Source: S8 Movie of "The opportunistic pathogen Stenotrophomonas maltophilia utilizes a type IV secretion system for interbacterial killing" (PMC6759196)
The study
The authors examine what a chromosomal type IV secretion system (T4SS), a cell-envelope machine that exports macromolecules, does when S. maltophilia K279a meets other bacteria. They compare wild-type and mutant strains in mixed cultures, using time-lapse microscopy of single cells.

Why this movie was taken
It is one of a set pairing S. maltophilia and Xanthomonas citri strains with or without a working T4SS. Here S. maltophilia lacks virD4, the ATPase that couples substrates to its T4SS, and carries no fluorescent label (dark cells). X. citri has a functional T4SS and expresses GFP from the virB7 promoter (green cells). Single panel, phase contrast overlaid with GFP fluorescence; cells lie between an agar slab and a cover glass at 28 °C. One frame every 15 min, 19 frames, clock in hours:minutes from 00:00 to 04:30. Scale bar 5 µm. Any arrows are the authors' annotations.

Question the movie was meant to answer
What happens over time to the cells of each species, in contact with the other species or apart from it?

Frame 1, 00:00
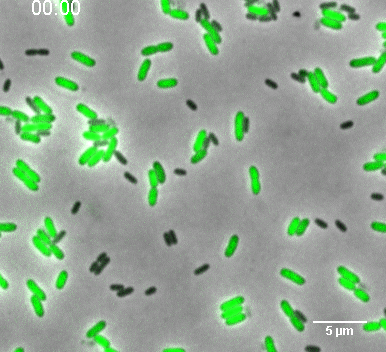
Two Gram-negative rods share this surface, and each carries a chromosomal T4SS that, in related work, kills rival bacteria on contact. In such systems VirD4 recruits toxic effectors, which pass through the envelope-spanning channel into a touching neighbour and attack its cell wall or membranes; immunity proteins protect the producer and its kin. Here S. maltophilia lacks VirD4, so it should be unable to deliver these effectors, although it may keep its immunity proteins. X. citri is fully armed, and its GFP reports virB7 promoter activity, not secretion itself. The pairing therefore asks whether X. citri kills a rival that cannot retaliate by this route, and whether death requires contact.

At the start, both species are mostly intact rods. X. citri cells are about 2 µm long and uniformly fluorescent, so the virB7 promoter is or has recently been active even in cells without a neighbour. S. maltophilia cells are shorter, and those lying alone or with kin are dense and phase-dark, providing an internal no-contact comparison. Constricted pairs in both species suggest division. Within mixed clusters, a few S. maltophilia look paler and grainy beside scattered debris; some may already be lysed, although halo and fluorescence spill from X. citri could also lower their contrast.

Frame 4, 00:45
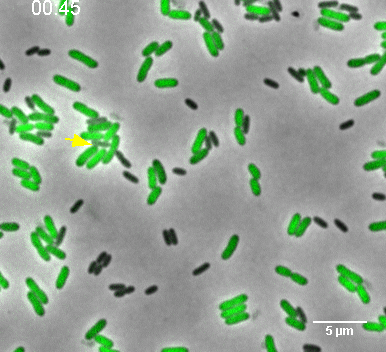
Both species are growing, and no contact killing is clearly visible yet. X. citri cells lengthen and several finish dividing: the adjacent pair beside the mixed clusters becomes four cells within the first 15 minutes, and constricted rods elsewhere separate into daughters. S. maltophilia away from X. citri also lengthens slightly and keeps its dense cytoplasm, so the VirD4 mutant is viable here. Some touching cells, such as the one beside the lower-left X. citri group, elongate too, so contact is not instantly lethal.

The arrowed S. maltophilia, enclosed by X. citri, is pale but still rod-shaped. It may be under attack, but it was equally pale at the start, so loss of contents is not established. The persistence of the other pale rods weakens my earlier suggestion that they had lysed.

GFP fades in isolated and clustered X. citri alike, too much for this modest growth to dilute; photobleaching is probable, although lower virB7 promoter activity could contribute.

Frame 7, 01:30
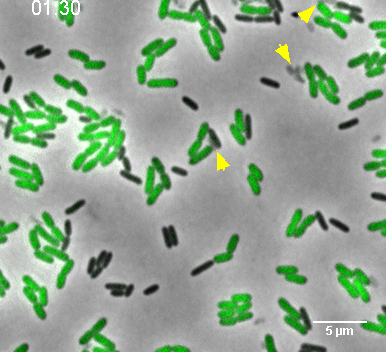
X. citri is now killing S. maltophilia neighbours one at a time. The enclosed pale rod disappears by 01:00, supporting the earlier suspicion that it was under attack, and one of the pair at that cluster's upper edge is lost by 01:15. By 01:30 two rods bordering the upper-right X. citri group have collapsed from dense cells to faint ghosts, and others are lost from the top-right cluster and from the pair beside the central group. Going from dense rod to ghost within 15 minutes suggests lysis: T4SS effectors probably weaken the wall or membranes until turgor expels the cytoplasm.

S. maltophilia lying apart keeps its density and elongates, so starvation or a freely diffusing toxin is unlikely. Contact does not kill on schedule, though: touching rods beside two X. citri groups divide, perhaps because delivery is sporadic or immunity delays death. X. citri shows no lysis and keeps dividing, its daughters filling vacated space and making new contacts.

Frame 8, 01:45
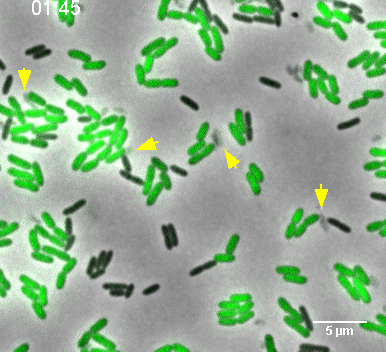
X. citri kills four more S. maltophilia neighbours in this interval, all bordering its cells. The arrowed rod beside the central trio was still about as dense at 01:30 as other S. maltophilia touching X. citri, and is now a shrunken ghost, so it lost most of its contents within 15 minutes. The rod at the pole of the right-hand group leaves only wisps, and one rod is lost from the edge of each of the two large left-hand clusters.

The right-hand death is the most informative: the victim lay between X. citri and a second S. maltophilia, which stays dense only a cell length away. This supports short-range delivery, probably T4SS effectors, over a toxin spreading through the agar or released by lysis. Timing remains variable, since the rod flanking the upper-central X. citri pair is still dense and now constricts at its middle.

X. citri beside fresh ghosts keeps dividing. GFP looks brighter, but the background gains signal too, so virB7 induction cannot be inferred.

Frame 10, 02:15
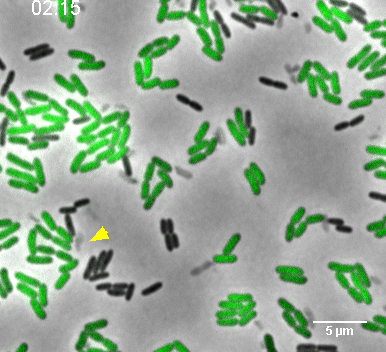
X. citri keeps killing by contact, and a touch at one pole appears to be enough. Four S. maltophilia neighbours lose their contents by 02:00 and at least two more by 02:15: the arrowed rod at the edge of the lower-left group and the unmarked rod beside the central group. The long, constricted cell touching the lower-central X. citri pair fades along both halves at once, although only one end touches. Its halves probably still shared cytoplasm or envelope, so damage at one pole emptied both. This ghost and the one beside the central group stay rod-shaped, which suggests that leakage can precede full breakdown of the wall.

S. maltophilia away from X. citri divides: an isolated pair becomes four, and the survivor near the earlier right-hand ghost splits in two. Lysis products therefore are not detectably toxic to kin. The constricted rod flanking the upper-central X. citri pair also completes division, so contact still gives only a chance of death. X. citri continues dividing without visible lysis.

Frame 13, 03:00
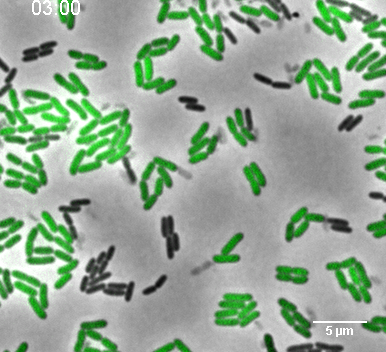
X. citri kills at least three more S. maltophilia neighbours by 02:30 and at least two more by 02:45; no further lysis is clear at 03:00. The 02:30 victims border the top cluster, the gap between the two large left-hand clusters, and the upper-central X. citri pair. By 02:45 a long dense rod on the outer flank of the far-left cluster is reduced to grey patches, and one of two newly divided sisters beside the X. citri column at the top becomes a smear.

In both newly divided pairs the sister survives: at the upper-central pair the lower daughter collapses while its sister, also against X. citri, stays dense, and at the top column the lower sister stays dense and lengthens. Once division separates the envelopes, damage probably stays within one cell. This fits the shared-compartment explanation for the constricted cell that emptied along both halves.

Survivors in contact are not arrested: one beside the lower-left group divides, the pale rod enclosed by X. citri appears to as well, and the rod at the central-left cluster's edge lengthens. They may have escaped delivery or neutralised some effectors, though no readout here separates these.

Untouched S. maltophilia multiplies: the upper-left pair becomes four and the lower-left microcolony expands. X. citri still divides, but its total area, which rose by almost a third between 01:30 and 02:30, gains only about 2% by 03:00, so its growth has nearly stalled as killing tails off.

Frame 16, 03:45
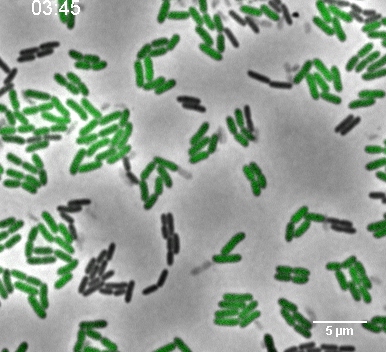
S. maltophilia keeps growing while X. citri divides with little net growth, and I see no clear new lysis, so the lull since 02:45 continues. Between 03:00 and 03:45 S. maltophilia gains about 14% in area, whereas X. citri gains none that I can detect, although the lone central pair becomes four; its cells are splitting existing length.

Contacts have not run out: the S. maltophilia below the large left-hand cluster divides by 03:15 while touching X. citri, and its distal daughter swings against the next X. citri group. The survivor flanking the upper-central pair elongates and stays dense, as do the two rods at the pole of the right-hand group. With several contacts persisting, chance alone now seems a weaker explanation. Survivors may tolerate effectors, or X. citri may be delivering fewer. Poor nutrition alone need not disarm X. citri, which elsewhere kept its T4SS density and its killing of E. coli across scarce-nutrient conditions [PMC7286519].

GFP cannot decide this: it dims in isolated and clustered X. citri along with the surrounding glow, which points to bleaching or an illumination change.

Rod-shaped ghosts persist more than an hour after emptying, so part of the envelope probably outlasts loss of cytoplasm. S. maltophilia away from X. citri expands its microcolonies.

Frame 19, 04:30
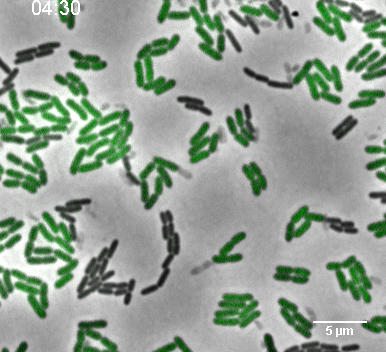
The surviving S. maltophilia keep dividing against X. citri, and no new lysis is clear through 04:30, so the lull has now lasted an hour and three quarters. The long survivor flanking the upper-central X. citri pair constricts and becomes two dense cells, and the two rods at the pole of the right-hand group become four. These cells can therefore complete wall synthesis and septation while in contact, which strengthens the case for tolerance, perhaps through immunity proteins, or for weaker delivery by X. citri.

X. citri itself has changed little: its large clusters barely expand, although the upper cell of the lower-central pair constricts. Slower growth could mean less energy for secretion, but nothing here measures that.

S. maltophilia apart from X. citri still multiplies in its microcolonies. Across the movie, clear lysis strikes only S. maltophilia touching X. citri, never visibly X. citri. That fits one-sided T4SS killing, but attributing it to the T4SS requires X. citri mutants.

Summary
X. citri and VirD4-deficient S. maltophilia compete as neighbours on a surface, and killing runs one way. In related systems, VirD4 recruits toxic effectors to the T4SS, which delivers them into touching cells. X. citri retains that pathway; this S. maltophilia should not be able to return the attack. Both species grow at first. An enclosed, already pale S. maltophilia disappears by 01:00. From then until 02:45, many S. maltophilia bordering X. citri turn from dense rods into ghosts, often within one 15-minute interval, which suggests lysis through wall or membrane damage. The timing is irregular, and some touching cells divide first. S. maltophilia away from X. citri stays dense and multiplies; one isolated pair becomes four cells by 02:15, and by 04:30 its descendants meet another untouched lineage in a longer chain. X. citri divides without visible lysis. Its total area nearly doubles by 02:30 and then hardly changes, although cells still divide. After 02:45 no new lysis is clear, and several S. maltophilia divide against X. citri.

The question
S. maltophilia often lyses when it touches X. citri, whereas S. maltophilia apart from it grows and divides. X. citri survives and divides in both situations. The movie answers this clearly for cell fate: 01:30 shows ghosts beside X. citri, 02:00 adds the cell emptied after touching at one pole, and untouched microcolonies expand through 04:30. The answer is only partial on whether contact is sufficient, because some touching cells survive to the end. On mechanism this movie alone shows only that T4SS delivery by X. citri fits. The companion S7 movie supports it: S. maltophilia ΔvirD4 touching X. citri that lacks virB stays dense and divides, with no ghosts that I could see. Loss of VirD4 fits the absence of retaliation; in the companion S9 movie with wild-type S. maltophilia, the authors mark lysed cells of both species.

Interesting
1. Killing stops while contacts remain. One S. maltophilia lineage, isolated earlier, grows up against the upper-right X. citri group by 03:00–04:30 and stays dense. X. citri growth stalls at about the same time. Weaker delivery, tolerant survivors or chance could each explain the lull, and slow growth alone is a doubtful cause: X. citri keeps its T4SS density and its killing of E. coli when nutrients are scarce [PMC7286519]. In S7, T4SS-deficient X. citri also stops expanding, from about 01:30, so the stall itself does not depend on killing. Confidence is moderate in the lull, low in the cause. Fresh S. maltophilia could be added to young and slowed X. citri, with secretion and energy state measured.

2. A constricted S. maltophilia emptied along both halves by 02:00, yet at two other places, by 02:30 and 02:45, one newly separated daughter lysed while its sister survived. Completed division may confine the damage. Confidence is low, from one example of the first and two of the second. Cytoplasmic and periplasmic reporters, imaged every few seconds, could test it.

3. Some ghosts keep a rod shape, one from 02:00 to 04:30, while others leave only wisps. Membrane failure may precede wall breakdown, or different effectors may act. I am confident in the shapes, not the cause. Wall and membrane dyes with single-effector mutants could separate these.

